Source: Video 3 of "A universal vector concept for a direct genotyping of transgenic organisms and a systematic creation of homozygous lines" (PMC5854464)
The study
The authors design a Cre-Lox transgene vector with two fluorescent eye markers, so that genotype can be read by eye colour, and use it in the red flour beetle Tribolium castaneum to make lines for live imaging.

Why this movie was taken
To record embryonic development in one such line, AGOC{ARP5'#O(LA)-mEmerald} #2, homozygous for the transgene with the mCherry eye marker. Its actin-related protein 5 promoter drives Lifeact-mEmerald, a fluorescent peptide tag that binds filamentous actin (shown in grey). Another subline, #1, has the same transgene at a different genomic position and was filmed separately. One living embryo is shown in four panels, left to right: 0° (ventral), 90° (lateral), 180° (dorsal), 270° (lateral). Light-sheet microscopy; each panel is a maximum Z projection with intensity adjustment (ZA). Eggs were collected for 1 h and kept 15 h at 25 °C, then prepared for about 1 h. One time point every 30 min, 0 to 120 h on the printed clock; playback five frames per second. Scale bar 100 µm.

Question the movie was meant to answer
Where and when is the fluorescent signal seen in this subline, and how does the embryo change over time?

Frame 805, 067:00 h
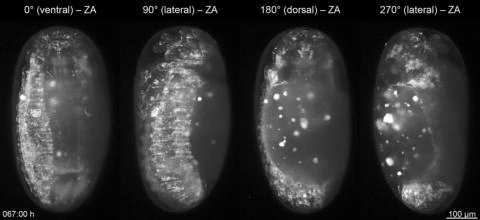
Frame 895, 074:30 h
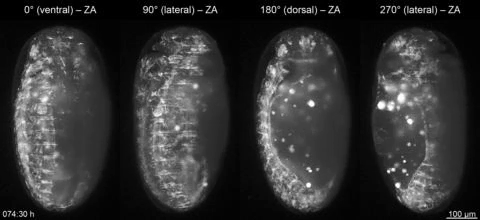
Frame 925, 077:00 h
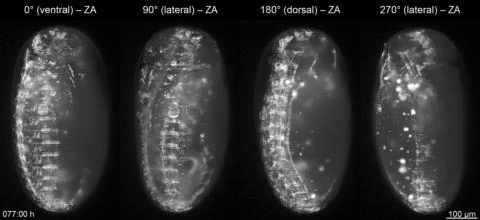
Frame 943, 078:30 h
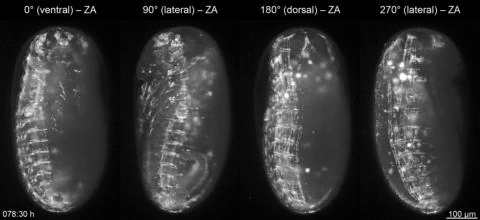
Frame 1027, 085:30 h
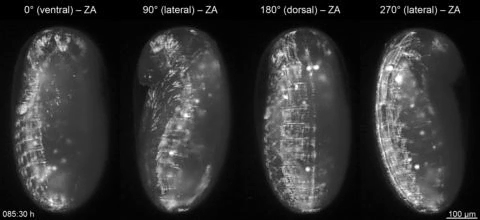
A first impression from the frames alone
Comb-like and dash-like muscle signal may be very early twitching, starting soon after the presumed membrane rupture. The frames show parallel short dashes at the ventral anterior trunk by 75:30 h, a wide fan of them at 78:30-82 h, and toothed, comb-like blocks in the head from 78:30 h. This is earlier than the 82 h given in the notes. Inference: a muscle that moves while the Z stack is taken would appear in several displaced copies after projection, so the pattern could record spontaneous contraction within a few hours of the reshaping at 72:30-73 h. Fibres lying obliquely to the optical planes, coarse Z spacing, or truly short fibres could give the same look.

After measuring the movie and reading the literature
Beetle embryo muscle dashes look like anatomy
Short bright dashes and comb-shaped blocks do appear in the legs and head of this beetle embryo a few hours after its membranes open, but in this one embryo they keep nearly the same arrangement from one half hour to the next, which fits separate short muscle fibres better than muscles caught twitching during the exposure.

When the beetle embryo's membranes open, legs and head come clear and actin-rich muscle is easy to see. The first reader noticed dashes in the leg region and toothed blocks in the head, and proposed that muscles twitched while each stack was taken.

What could not be tested comes first: there are no raw planes, fast recordings, muscle block or fixed embryos, so the cause is inferred.

The pattern is there. Dashes are visible by about 75 h, the fan and combs by 78-78.5 h. Each time point is an independent stack. At 79-84 h, at least half of the peaks recur in place at the next time point in 9 of 10 pairs for the fan and 10 of 10 for the head (medians 0.76 and 0.72; chance 0.12-0.13). Simulated twitching, with fresh random copies in each stack, gives only 0.19-0.45. A single fixed copy would raise the autocorrelation to 0.37-0.42; the real fan stays at or below 0.16 beyond 4.5 px. Planes are 2.58 µm apart, under one displayed pixel, so coarse Z steps are a poor cause.

A second embryo, from the other subline, shows the same fan and combs after its own later opening, and Figure 4C shows them in both sublines, without comment. A stereotypic leg muscle pattern is already described (PMC6469426). Short separate fibres are the best reading; which muscles they are is inferred.

Several results limit this. At 75-78 h matching is 0.16-0.55, and in the second embryo at 80-86 h only 8 of 12 fan and 3 of 12 head pairs reach half. Both embryos are being reshaped then, so twitching cannot be separated from movement of the whole body. The fan's two-hour correlation falls from 0.75 at 80 h to 0.37 at 83 h. Matching is also high after 100 h, when movement is expected, so the test speaks against twitching in most stacks, not against rare twitches.

Movement is seen later. The leg fan shifts at 84.5-86.5 h and returns at 87 h; the head takes another pose for one time point at 87.5 h, with a score of 0.40, against false alarms of up to 0.13 before muscle. No such outlier occurs in 20 time points from 73 to 83 h in any of three regions. The cause is untested. Published twitching begins 7.6 h after rupture at 30°C (PMC4117572). My scaling gives about 85 h here, in line, but about 93 h in the second embryo, whose outliers begin at 88 h, so timing is only roughly ordinary.

The observation is sound; the twitching inference is not supported, and little is left as new.

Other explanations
1. Twitching during the stack makes the dashes and combs (the reader's idea). Likelihood about 0.06. For: a stack of up to 150 planes at 50 ms lasts at least 7.5 s; low matching at 75-78 h is compatible with it. Against: simulated twitching gives 0.19-0.45 matching, the real pattern a median of 0.72-0.76 at 79-84 h; no common copy offset. Simulated copies used random offsets of up to about 7 px by design; very small or exactly repeated motion is untested.
2. Coarse Z spacing cutting oblique fibres into dashes. Likelihood about 0.04. The 2.58 µm spacing is under one displayed pixel, so a 45° fibre steps by less than one pixel. Not tested on raw planes.
3. Light-sheet stripes. Likelihood about 0.05 overall, less for the fan. The across-panel to along-panel ratio in the fan is 0.1-0.2 at 79-88 h against 1.8-2.4 in the pre-muscle ventral germband at 10-17 h; but the yolk control ranged 0.2-2.6, so this test is weak, and the fan patch reached 2.1 at 75 h. Stripes may sharpen horizontal marks at 73-76 h and were not measured in the head.
4. For the 84.5-87.5 h pose changes only: passive settling, membrane contraction (published waves) or a test false alarm rather than muscle. Muscle is likelier for the head change (about 0.65); the 2 h leg change could well be passive.

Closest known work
PMC4117572 (opened), nearest for timing: at 30°C serosal rupture 52.1±2.3 h, first muscle twitches 59.7±2.6 h (7.6 h apart). Same: a staged interval from opening to movement. Different: warmer, lateral body muscle, live filming rather than 30 min sampling.
PMC6469426 (opened), nearest for the pattern: stereotypic leg pattern and about 29 abdominal fibres per segment. Different: EGFP, first-instar leg; its figure images could not be viewed.
PMC4786423 (opened): same rupture and twitch landmarks.
PMC12705995 (opened): names muscular movement, defined as starting at the end of dorsal closure, 28-37 time points after the rupture mark in the entries I read.
PMC12538966 (opened): contraction waves of the membranes.
PMC3828757 (opened): no match for muscle or twitch.
PMC5399620 (abstract only): spontaneous twitching precedes striated muscle in Drosophila abdominal muscle.
Left as new: at most, Lifeact timing of leg and head fibres in two embryos; nothing on mechanism.

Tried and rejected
Stripe-direction ratio: control too variable, used weakly. Dash orientation: too few pixels per dash. Nearest autocorrelation peak, 3.2-3.6 px at 0.28-0.39: may only reflect dash elongation. Outlier test as a clean movement detector: rejected, because it gives 5 of 150 false alarms before muscle in the main movie and 2 of 150 in Video 2. An earlier statement that no control time point passes held only for 30-60 h and is narrowed here. Video 2's abdominal outlier at 79 h (0.22) coincides with membrane opening and is not counted as twitching, though its cause is untested. A close match to the published twitch time was dropped: scaling by age at rupture predicts about 85 h in the main movie, near the 84.5-87.5 h seen, but about 93 h in Video 2, where outliers start at 88 h and recur at 93 h.

